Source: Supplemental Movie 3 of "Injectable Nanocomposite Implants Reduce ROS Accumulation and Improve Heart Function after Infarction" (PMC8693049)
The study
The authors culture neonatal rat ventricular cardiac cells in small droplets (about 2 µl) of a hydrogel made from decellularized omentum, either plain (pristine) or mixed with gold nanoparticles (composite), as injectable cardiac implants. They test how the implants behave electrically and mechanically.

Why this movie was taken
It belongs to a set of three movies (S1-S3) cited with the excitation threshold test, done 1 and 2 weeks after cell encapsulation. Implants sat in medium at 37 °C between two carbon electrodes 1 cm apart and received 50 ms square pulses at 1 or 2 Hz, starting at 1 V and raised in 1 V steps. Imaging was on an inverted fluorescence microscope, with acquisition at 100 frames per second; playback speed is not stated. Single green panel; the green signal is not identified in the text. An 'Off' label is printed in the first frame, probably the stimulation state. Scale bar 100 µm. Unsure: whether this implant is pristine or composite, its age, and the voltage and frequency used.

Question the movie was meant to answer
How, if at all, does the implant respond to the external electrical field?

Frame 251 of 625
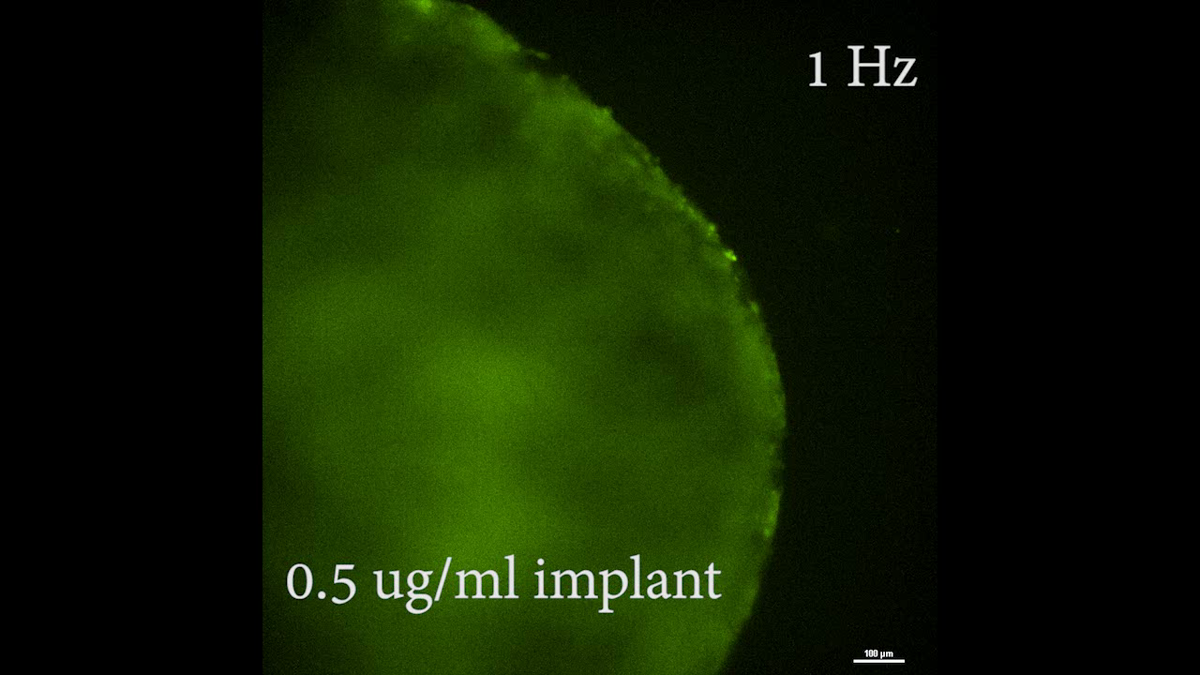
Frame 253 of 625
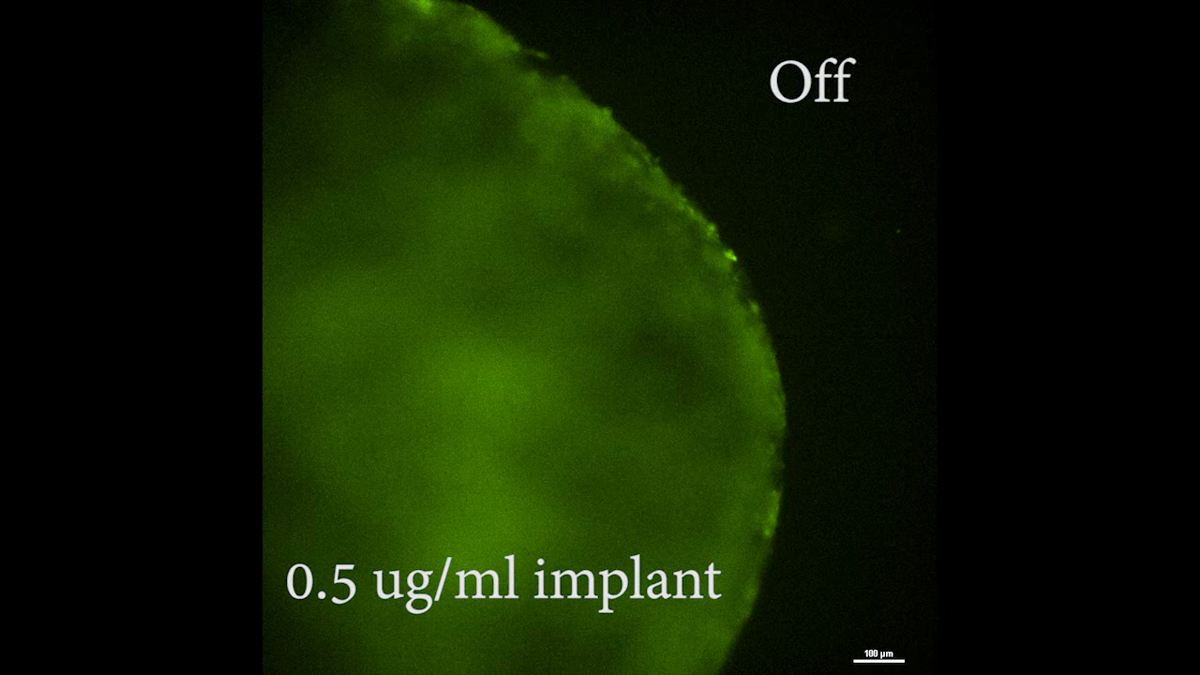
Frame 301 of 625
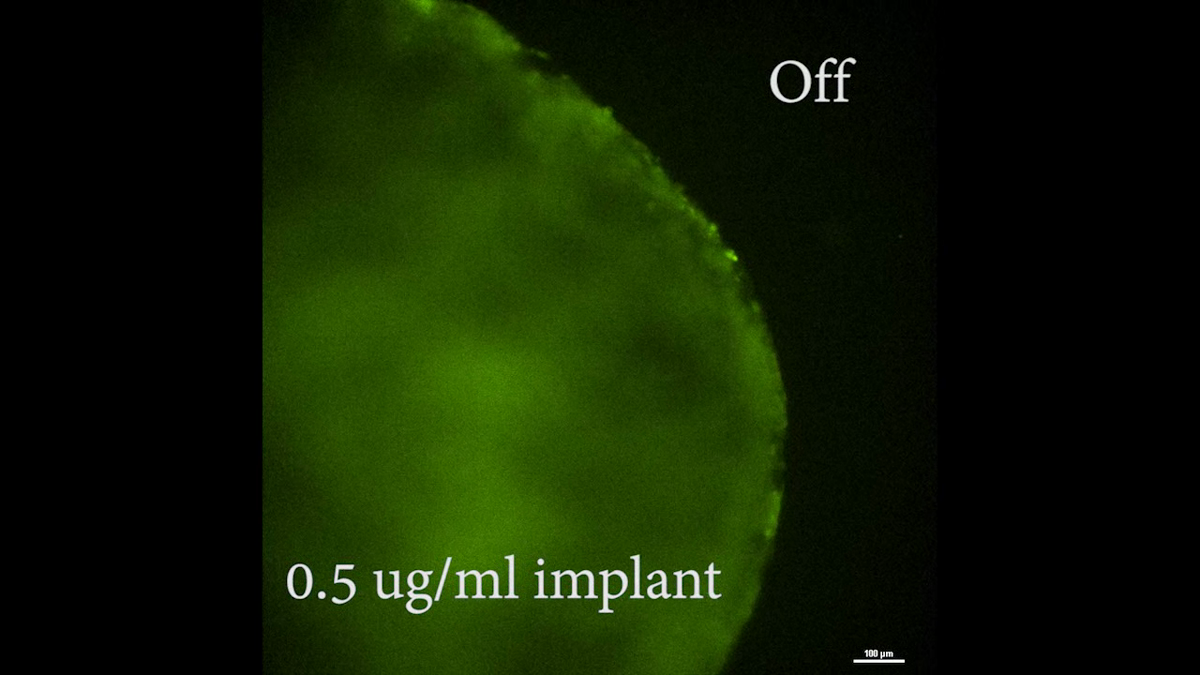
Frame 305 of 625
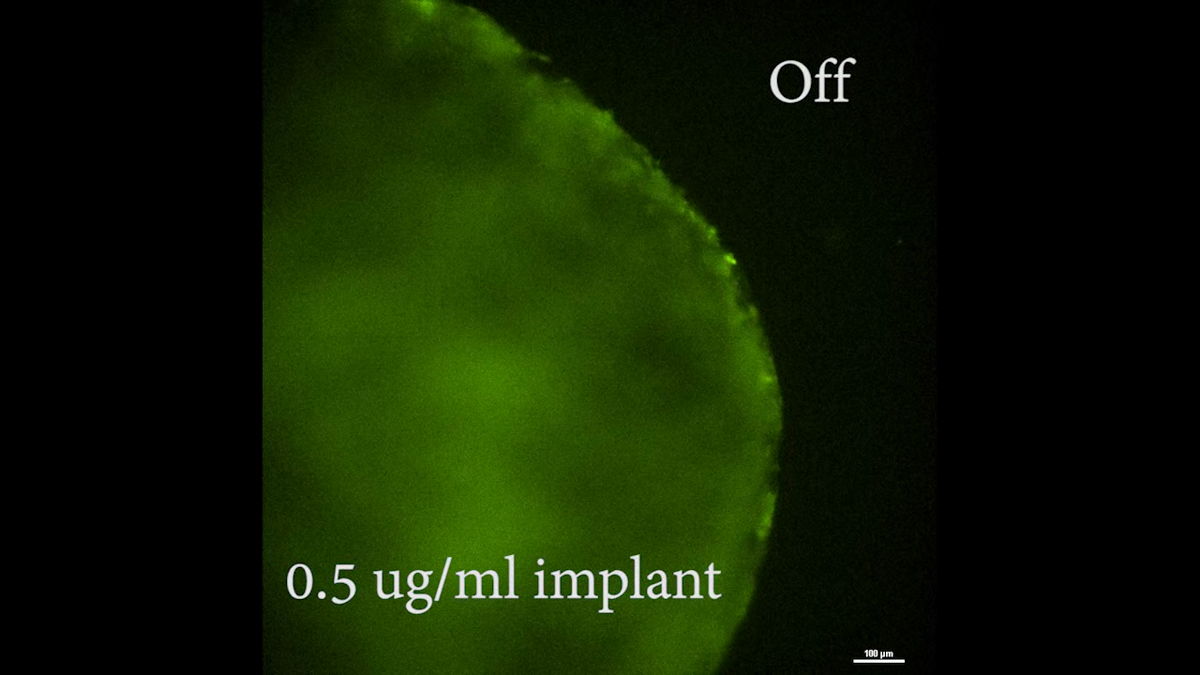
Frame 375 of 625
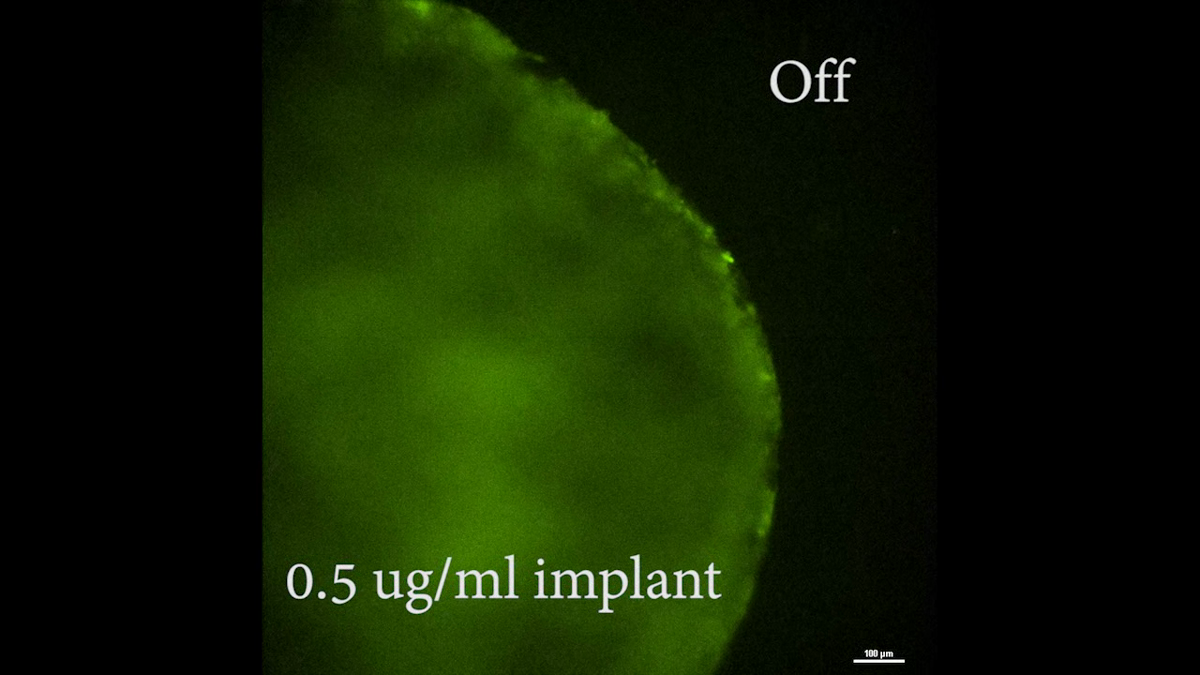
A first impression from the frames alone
A single escape beat follows each pacing train at almost the same delay, whatever the train rate. The last 1 Hz beat began near frame 222 and a label-Off beat began near 303 (about 81 frames). The last 2 Hz beat began near 486 and another label-Off beat began near 564 (about 78 frames). At the inferred 25 frames per second the delays are about 3.2 and 3.1 s, although the second train had twice the rate and twice the beats. No beat occurred in about 121 frames before any pulse. Established: overdrive suppression would usually lengthen the pause after faster pacing, whereas triggered release from an overloaded sarcoplasmic reticulum would usually shorten it. The near-equal delay fits neither simply. Inference: pacing may reset, or switch on, a slow local oscillator that is otherwise irregular or silent. Only two events were seen, so coincidence is possible. The quiet stretches after each escape beat (about 69 and 61 frames) are too short to show whether the site would have fired again at the same period.

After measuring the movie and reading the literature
One unpaced beat follows each pacing train
In one of three filmed lab-grown heart-tissue droplets, a single unpaced beat came 3.2 seconds after the last paced beat in both rest periods, once after five slow pulses and once after ten faster ones, but two events cannot show that pacing sets the delay.

Two limits come first. The unpaced beat occurred after 2 of 2 trains in one implant and in 0 of 2 sister implants, and no test of cause can be run on these files: there is no pulse log, no repeat and no rest long enough to show a second unpaced beat.

The beats are real. The rim is quiet as a whole for 121 frames, follows five 1 Hz pulses, rests, follows ten 2 Hz pulses and rests again. In each rest it beats once, shortening about 8 pixels at the lower edge against noise near 0.2. A search for the paced pattern in the quiet stretches finds only these two. Each begins 3.2 s after the last paced beat: 79.87 and 79.79 frames, equal within about 0.4 frame of measurement error.

They look like the tissue's own beats. They resemble each other (0.973) more than paced beats (0.80-0.895), and the upper rim takes less part, with upper-to-lower shortening of 0.36 and 0.49 against 0.67-0.86 in six paced beats. A field pulse should recruit both regions as before, so a stray pulse is unlikely, though not excluded. The rests are not duplicated footage.

A pacemaker site restarted by the last captured beat fits best, at about 42%. Suppressed automatic beats should come later after faster pacing and triggered ones sooner, as measured in guinea pig hearts; neither shift appears, but rate and beat number changed together.

Much speaks against a special mechanism. A steady clock of this period should have fired before pacing. No site leads both beats, at 80 ms sampling. In the sister movies several single cells fire slowly by themselves, before pacing and through it, and one rim site here brightens alone before pacing. One pristine cell fires once after the 1 Hz train, earlier, and not after the 2 Hz train. Slow irregular self-firing is thus ordinary in this preparation, and coincidence holds about 35%: agreement within the first reader's 3 frames has a chance of 5-21%, within 0.4 frame 0.6-3%, and the pair was chosen after viewing.

The paper uses the movies for excitation threshold; passages read, Fig. 3, Fig. S2 and supplement captions show no beats after pacing. Self-beating of such cells, its return after field pacing and resetting of cardiac oscillators are known. What is left as new is one near-equal pair of delays: a new case of a known kind, unproven beyond this implant.

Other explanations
1. Slow irregular automaticity with no real link to pacing, about 35%. For: self-firing cells at several slow rates in S1 and S2, and one in this implant; silent opening; 0 of 2 repeats; event picked after viewing. Against: if timing is free within the rests, agreement within 0.4 frame has chance 0.6%, within 3 frames 4.7%; with a preferred interval (CV 10%) 2.8% and 21%. 2. Triggered activity after calcium loading, about 13%. For: whole-rim unpaced beats only after pacing; one S1 cell fires once after one train. Against: triggered recovery intervals shorten with faster pacing (PMC4332283), here no change; 3.2 s is long (established knowledge). Rate and beat number changed together, so not excluded. 3. Overdrive suppression of a regular pacemaker, about 5%. Against: no rim beats before pacing, no longer pause after 2 Hz. 4. Stray pulse, about 4%. Against: altered recruitment in both (a field pulse should recruit as paced beats do, inference), and no comparable S1 or S2 beat. For: no pulse log; the S2 trace near 559-563 is close in time to 564 but minute. 5. Splice, copied footage or focus artefact, under 1%.

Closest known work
Nearest: PMC4332283 (opened, passages): recovery beat after pacing stops in guinea pig hearts, interval plotted against rate; control lengthens, digoxin shortens. Same measure; differs in a beating intact heart, faster rates and rate dependence. PMC3614864 (opened, passages): field-paced neonatal rat cells return to their own rate when pacing stops, and after stimulation either stop or beat irregularly, as did controls; same cells, no delay measured. PMC12900431 (opened, passages): phase resetting of regularly beating human stem-cell heart spheroids. PMC3596330 (opened, passages): 82% of neonatal rat monolayers beat spontaneously. PMC4735644 (opened, passages): week-long pacing shifts intrinsic rate in human cells. PMC6337610 (opened, no match). PMC8178324, PMC4160570, PMC3930634: abstracts only. Left as new: only the near-equal delay after two different trains in one otherwise quiet implant, not found in 10 title-and-abstract searches.

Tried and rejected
Copied footage: rejected. Stimulator-programme event: the delay from the nominal train end differs (about 55 and 67 frames) and no comparable S1 or S2 beat; not supported. Apparent S2 beat near 583: rejected, background drops from 14.6 to 9.2 grey levels while the label stays near 235; this corrects my earlier statement that the text dims too. S2 rise at 559-563: unresolved, at most 3% of a paced beat. S1 frames 1-3 show a paced-like state that drops abruptly by frame 5: probably an edit, not counted. Search for a site that leads both unpaced beats: null at 80 ms sampling. Onset lag between rim sectors: about half a frame or less, below sampling. Diastolic ramp: none seen in rim fluorescence, which would not exclude a membrane ramp. One script in a check stopped for lack of memory before the main movie; rerun in a check.

